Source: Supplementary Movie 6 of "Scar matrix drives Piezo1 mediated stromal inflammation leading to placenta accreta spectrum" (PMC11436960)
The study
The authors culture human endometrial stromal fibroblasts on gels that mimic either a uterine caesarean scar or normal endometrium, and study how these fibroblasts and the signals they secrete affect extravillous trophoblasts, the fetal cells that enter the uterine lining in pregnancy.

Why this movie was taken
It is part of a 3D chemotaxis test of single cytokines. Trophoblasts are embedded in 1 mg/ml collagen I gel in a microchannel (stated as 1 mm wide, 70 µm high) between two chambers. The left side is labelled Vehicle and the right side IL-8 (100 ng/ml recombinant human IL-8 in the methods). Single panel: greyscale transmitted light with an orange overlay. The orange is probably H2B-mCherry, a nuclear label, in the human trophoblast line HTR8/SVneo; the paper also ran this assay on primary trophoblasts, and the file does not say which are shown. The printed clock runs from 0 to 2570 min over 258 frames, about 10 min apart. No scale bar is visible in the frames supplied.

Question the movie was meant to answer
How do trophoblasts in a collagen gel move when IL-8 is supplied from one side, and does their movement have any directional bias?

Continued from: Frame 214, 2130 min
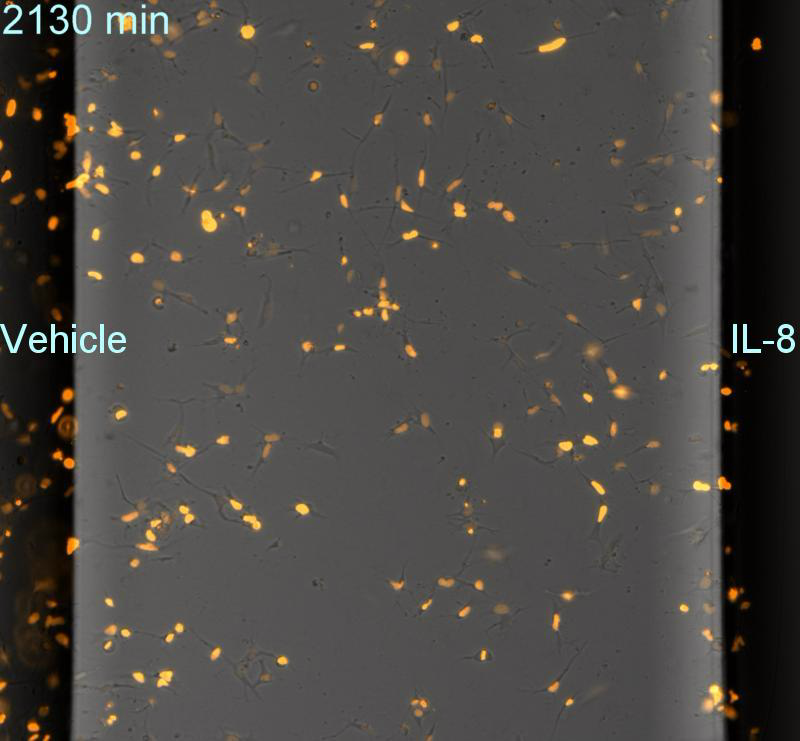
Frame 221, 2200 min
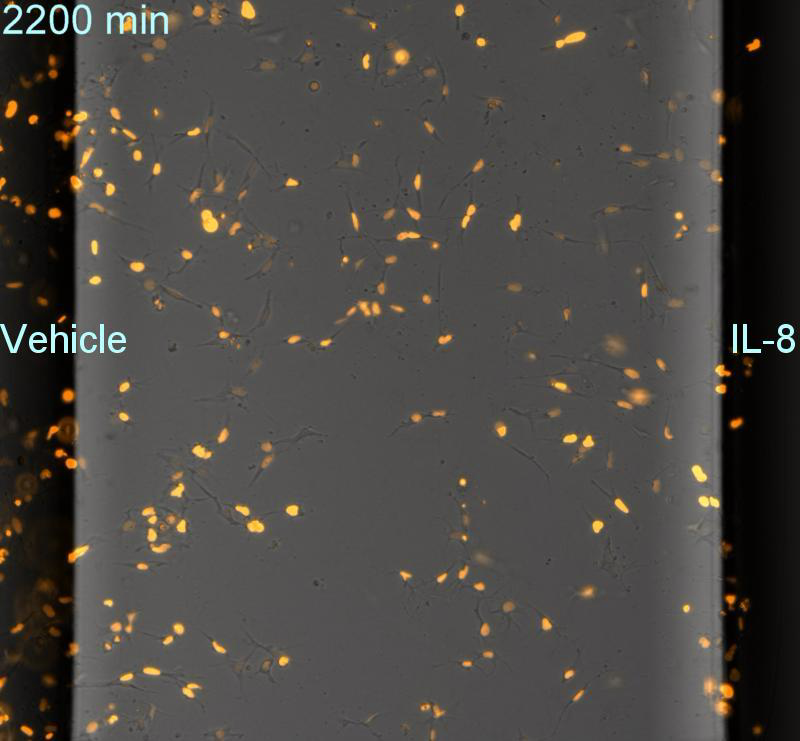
The trophoblasts in the IL-8-side half now show one of their clearest net shifts toward that chamber, although reaching its edge does not commit them to leaving. Of about 80 nuclei followed there, 22 gained more than 15 µm toward IL-8 and five lost it, a mean of roughly 6 µm in 70 min if the gel spans 1 mm; the vehicle-side half is balanced. At the border the upper pair slips to the edge by 2190–2200 min and partly straddles it. Lower down, however, a cell that lay just beyond the border is back inside by 2180 min, and two nuclei sit there by 2190 min.

Inside the gel, one central cell runs roughly 50 µm toward IL-8, then stalls after 2180 min, and the elongated upper-centre cell gains about 30 µm. Another bright cell in the IL-8-side half steadily retreats about 40 µm. The two recoupling spindles touch by 2150–2160 min, then part obliquely, one toward IL-8; contact may have repolarised them, as contact inhibition of locomotion does in other cells.

A lower-central cell splits into two nuclei by 2160 min, and a round vehicle-side cell gives way to two, separated parallel to the border. Both fit division without gradient-aligned dispersal.

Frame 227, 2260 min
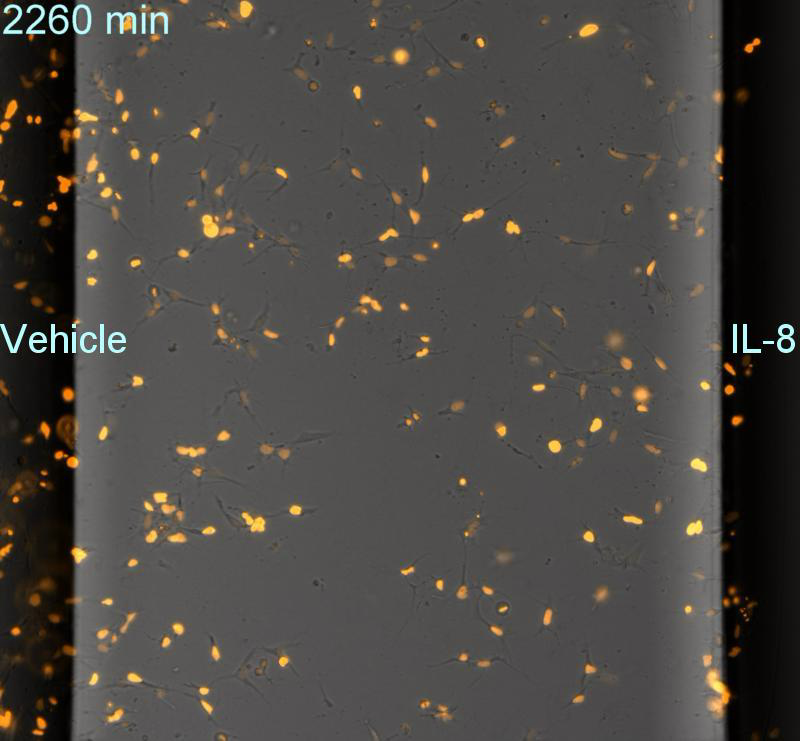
The trophoblasts keep dividing while individual cells head both ways, with more of the IL-8-side movers gaining ground toward IL-8. One central spindle rounds around an H2B bar by 2210 min and holds separated chromatin masses by 2240 min, consistent with metaphase passing to anaphase within about 30 min. A lower-central cell is round around a compact bar by 2240–2260 min, probably in metaphase.

A dimmer upper-centre cell runs obliquely, gaining roughly 40 µm toward IL-8 if the gel spans 1 mm, and the elongated runner above it gains about 25 µm. Against this, one bright IL-8-side cell backs steadily away by about 30 µm, and one of the upper pair straddling the IL-8 border re-enters the gel. Two touching bright neighbours part, one rounding up on the vehicle side of the other. Of about 83 nuclei followed in the IL-8-side half, 17 gained more than 15 µm and eight lost it; the vehicle-side half is balanced.

Near the centre, one cell moves very roughly 50 µm parallel to the borders, mostly between 2220 and 2240 min, and stops beside a neighbour. Fibres or contact probably guided it more than the gradient did.

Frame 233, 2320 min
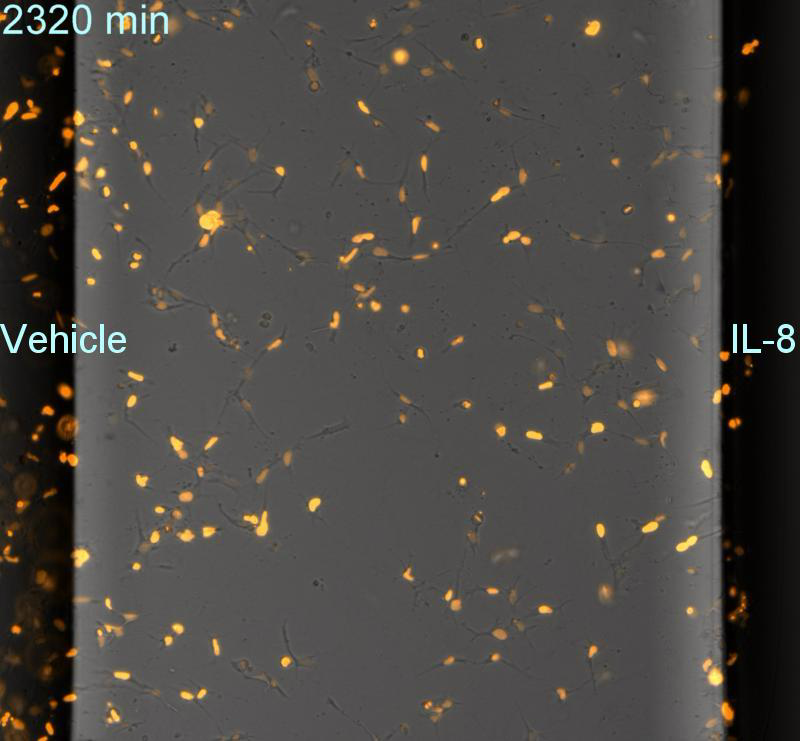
The trophoblasts are dividing in quick succession, mostly on the vehicle side, while the slight gain toward IL-8 comes from the other half of the gel. Near the vehicle border, a round cell holds an H2B bar until about 2290 min and separated masses by 2300 min, consistent with metaphase passing to anaphase; its daughters part parallel to the border. Deeper in, an unlabelled spindle retracts, rounds by 2290 min and is a doublet by 2320 min. The lower-central cell suspected of metaphase shows two masses by 2270 min.

Two vehicle-side cells move roughly 30 to 40 µm toward IL-8, and a bright upper-centre cell gains about 40 µm obliquely, drawn out ahead of a long process, probably slow to release its rear grip. On the IL-8 side, one bright cell backs away by about 30 µm after leaving its neighbour. Taking the halves as wholes, 11 IL-8-side nuclei gained more than 15 µm and five lost it, whereas vehicle-side gains and losses are nearly equal (11 and 13). Spilling out of the crowded vehicle side is therefore a poor explanation for this small imbalance.

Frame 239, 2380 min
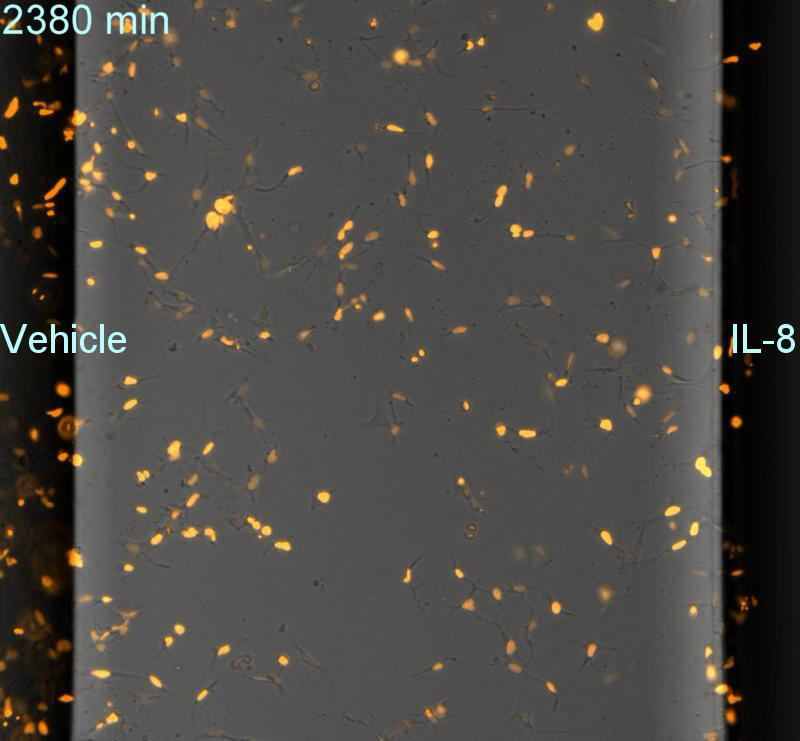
The trophoblasts are adding cells by division, and where daughters go depends on their later crawling as well as on the division axis. Near the vehicle border, one compact nucleus gives way to two by 2330 min, aligned across the channel. A slightly deeper pair, the daughters just described as parting parallel to the border, swings around by 2340 min and spreads obliquely to roughly 50 µm apart, the leading sister heading toward IL-8. Close pairs also replace single nuclei near the top and, by 2370 min, in the centre.

The large vehicle-side nucleus is not newly dividing. It already consisted of a larger and a smaller rounded body in contact, and as motile neighbours crowd over it these bodies are masked, then reappear apart by 2370–2380 min. With no H2B bar, the neighbours have probably pushed or pulled them apart.

One upper-centre cell moves steadily about 50 µm toward IL-8, while a vehicle-side cell backs away about 25 µm and the elongated runner stops. Moves toward and away from IL-8 are nearly equal in number across the gel, so this interval adds nothing to a directional bias.

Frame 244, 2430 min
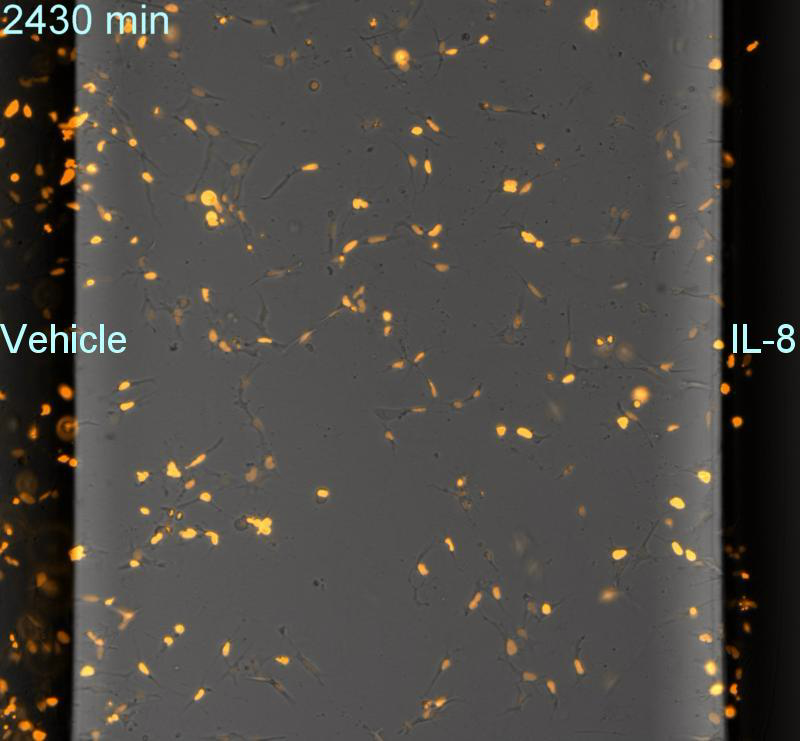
The trophoblasts still crawl one by one, and moves toward and away from IL-8 are close to balanced despite one fast run that way. Near the vehicle border, one cell travels obliquely roughly 65–70 µm toward IL-8 in 50 min if the gel spans 1 mm, slowing after 2420 min. A spindle deeper in gains about 20 µm, mostly by 2410 min, while its long rear process straightens and shortens, consistent with actomyosin pulling the tail in. Several cells in the IL-8-side half gain 20 µm or so, but nearly as many lose it.

An oblique chain in the lower vehicle-side half collapses into a clump by 2420 min, drawing its leading member back roughly 30 µm, probably through adhesion and contraction. A cell also enters the gel from the upper IL-8 border by 2410 min. Over so short an interval, runs like the fast one say more about how quickly a single cell can travel than about steering.

The large vehicle-side body now appears as a smooth sphere and a lobed body, clear of each other, with smaller nuclei beside them. Their unequal sizes make a clean division unlikely; abnormal mitosis, death or overlapping neighbours remain possible.

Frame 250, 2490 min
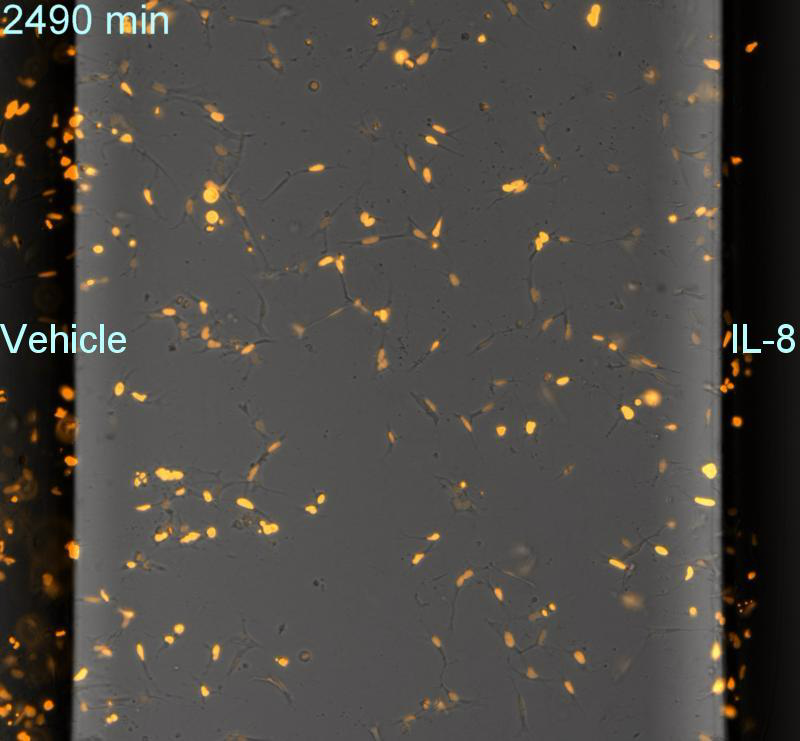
The trophoblasts in the two halves now shift in opposite directions: IL-8-side cells gain slightly toward IL-8, and vehicle-side cells slip back toward vehicle. Of those that moved more than 15 µm, 12 gained and seven lost ground in the IL-8-side half, while in the vehicle-side half three gained and 13 lost it. Each half moving toward its nearer border fits dispersal, perhaps with attraction adding to it on the IL-8 side.

A bright cell in the IL-8-side half moves steadily about 40 µm to that border if the gel spans 1 mm. A vehicle-side cell covers a similar distance the same way, mostly after 2450 min, whereas others in that half back up by 45–60 µm. One of a touching pair near the IL-8 border backs away about 25 µm by 2460 min, and another cell peels off the lower vehicle-side clump toward vehicle, so that contraction was not lasting.

Near the centre, two neighbours part mainly parallel to the borders, and a long process still links them. Probably adhesion and tension along this bridge shape their path. A round cell in the lower vehicle-side half becomes two close nuclei by 2450 min, fitting division.

The lobed body below the large nucleus has rounded into a smooth sphere with a small fragment beside it. Neither sphere spreads, favouring death or failed mitosis over normal division.

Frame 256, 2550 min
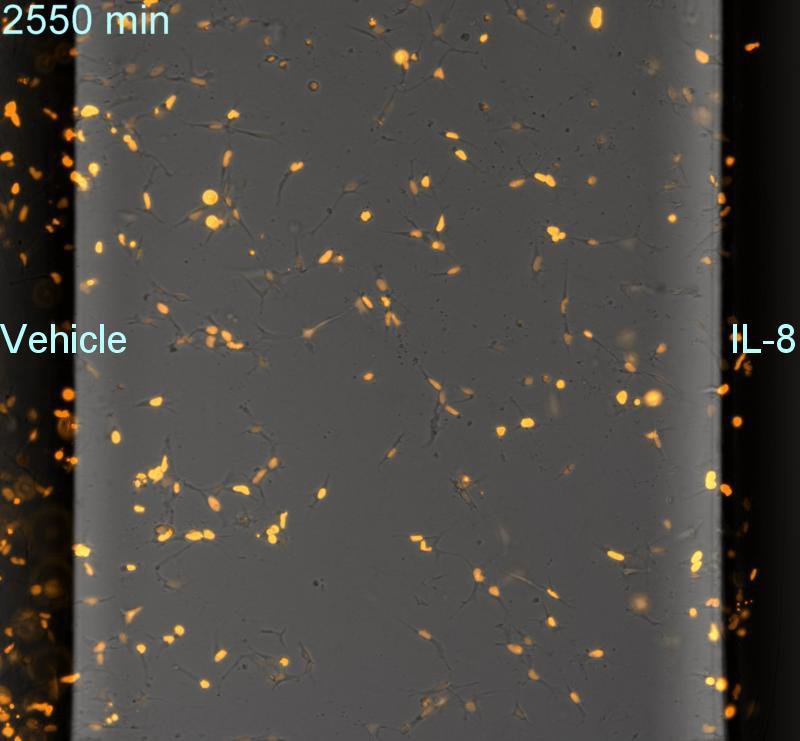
The trophoblasts still make and break contacts this late in the recording, and those in the IL-8-side half again shift toward IL-8. Of about 83 nuclei followed there, 19 gained more than 15 µm and eight lost it, a mean of roughly 6 µm in 60 min if the gel spans 1 mm; the vehicle-side half is balanced. One upper cell close to the middle of the gel runs steadily toward IL-8, roughly 65–70 µm. In the lower IL-8-side half another covers about 55 µm the same way, mostly by 2520 min, then stops against a border cell, so contact may have halted it.

Against these, an upper vehicle-side spindle backs away about 30 µm. One of a close pair, possibly recent sisters, returns about 40 µm to the lower vehicle-side clump. A touching pair nearer the vehicle border parts after 2510 min, one cell running parallel to the border and the other toward IL-8, reminiscent of contact inhibition of locomotion.

A nucleus emerges from over the large sphere and crawls off, so overlap explains some of its earlier lobing. Both spheres stay unspread, still favouring death or failed mitosis. The IL-8-side shift is small beside the cells' wandering, and only a no-gradient control could show that IL-8 causes it.

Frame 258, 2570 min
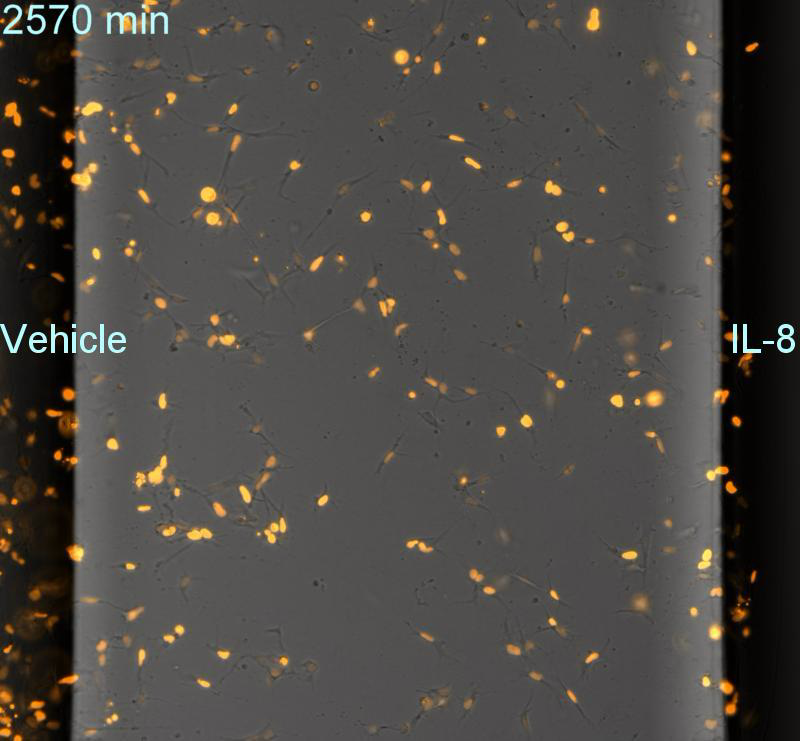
The trophoblasts remain motile to the end, and this last 20 min contains more traceable short moves toward IL-8 than away from it. Two neighbouring cells right of centre advance together and steadily by roughly 20–25 µm if the gel spans 1 mm. The lower IL-8-side cell that stopped earlier stays near its contacts, while a bright cell there gains about 20 µm. Against this, a cell near the upper IL-8 border backs away about 15 µm, and one in the vehicle-side half moves a similar distance toward vehicle.

At the IL-8 border, one bent bright nucleus becomes two touching nuclei, one on the edge; this could be late division or overlapping neighbours separating. Deeper in, one of two cells aligned along a process leaves it and joins another neighbour, so contacts still turn over.

Both large spheres stay unspread. Such short steps cannot separate chemotaxis from persistent random crawling, so IL-8-directed bias remains weak by eye.

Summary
Trophoblasts invade by extending protrusions, gripping collagen and pulling the body forward. Here dispersed, often compact cells (0 min) became spindle-shaped or branched by 330–660 min and crawled one by one in mixed directions. Some extended a front process before the nucleus followed and the rear released late, as expected for traction-based crawling. After 600 min the median shift was about 8 µm in an hour if the gel spans 1 mm; only about 1% exceeded 45 µm, and brief runs were faster (65–70 µm in 50 min by 2430 min). Cells divided repeatedly, clearly by 660 min (H2B bars at 660, 830 and 1950 min), so local numbers rose without migration. Neighbours linked into chains by 990 min, but these broke and re-formed: the central chain was lost by 1580 min, and new ones had different members. Contacts, fibres and proliferation therefore probably shape each path alongside any gradient. Cells crossed the vehicle border both ways, and at least one slipped past the IL-8 border and came back (2120–2180 min). By 2570 min the gel held many more cells, still motile and exchanging contacts.

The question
The movie answers this partly. Motility is clear, and there is a small net drift toward IL-8, but only in the IL-8-side half. Pooled over followed nuclei from 660 min, the part just past the middle drifts about 1.7 µm/h toward IL-8 (95% range roughly 1.0–2.5), and the part nearer IL-8 about 1–4 µm/h depending on how nuclei are linked. The vehicle-side half shows no net drift either way, and movement parallel to the borders averages near zero. The drift was plainest at 660–1580, 2200 and 2550 min and absent at 1900 and 2430 min. It is small beside the cells' wandering, which is why it is hard to see by eye. A stronger response near the source would produce this pattern, but so could dispersal toward the IL-8 border and its less crowded chamber; spilling out of the dense vehicle side fits poorly, because that half does not drift. The gradient is not visualised, and the paper's movies checked here include no matching chamber without IL-8. Vehicle-only and uniform IL-8 controls are needed.

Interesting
First, some divisions look abnormal. Three- or four-armed chromatin in round cells breaks into several masses (360–420, 1630–1680, 1880–1940 and 1970–2050 min), as in multipolar mitosis. In other cells this is common after tetraploidy and rises when p53 is lost (PMC3208627). A large, almost stationary vehicle-side nucleus was two touching bodies by 2130 min, was jostled apart by neighbours by 2380 min and ends as two unspread spheres: failed mitosis, death or polyploidy. Invasive trophoblasts are often tetraploid in vivo, though by even genome duplication (PMC6200260). The shapes are clear; the causes are guesses. Confocal imaging with DNA-content, tubulin and caspase reporters would distinguish them.

Second, touching cells sometimes part in opposite or new directions (2150–2200, 2510–2550 min), while elsewhere chains and clumps re-form. Contact inhibition of locomotion competing with adhesion could dilute a weak gradient response. Contact turnover is clear; the mechanism is a guess. Compare tracks at low density, with cadherin blocking and fibre imaging.

Third, H2B signal rises in most cells: the typical nucleus brightens from about 50 to nearly 130 display units by 1580 min, then levels off. Two immobile bright nuclei and the background stay nearly constant, so a global change of exposure or display scaling is unlikely. Reporter expression probably recovers as cells adhere and cycle, though flattening into focus could add to it. Raw intensity per nucleus with reference beads would settle this.

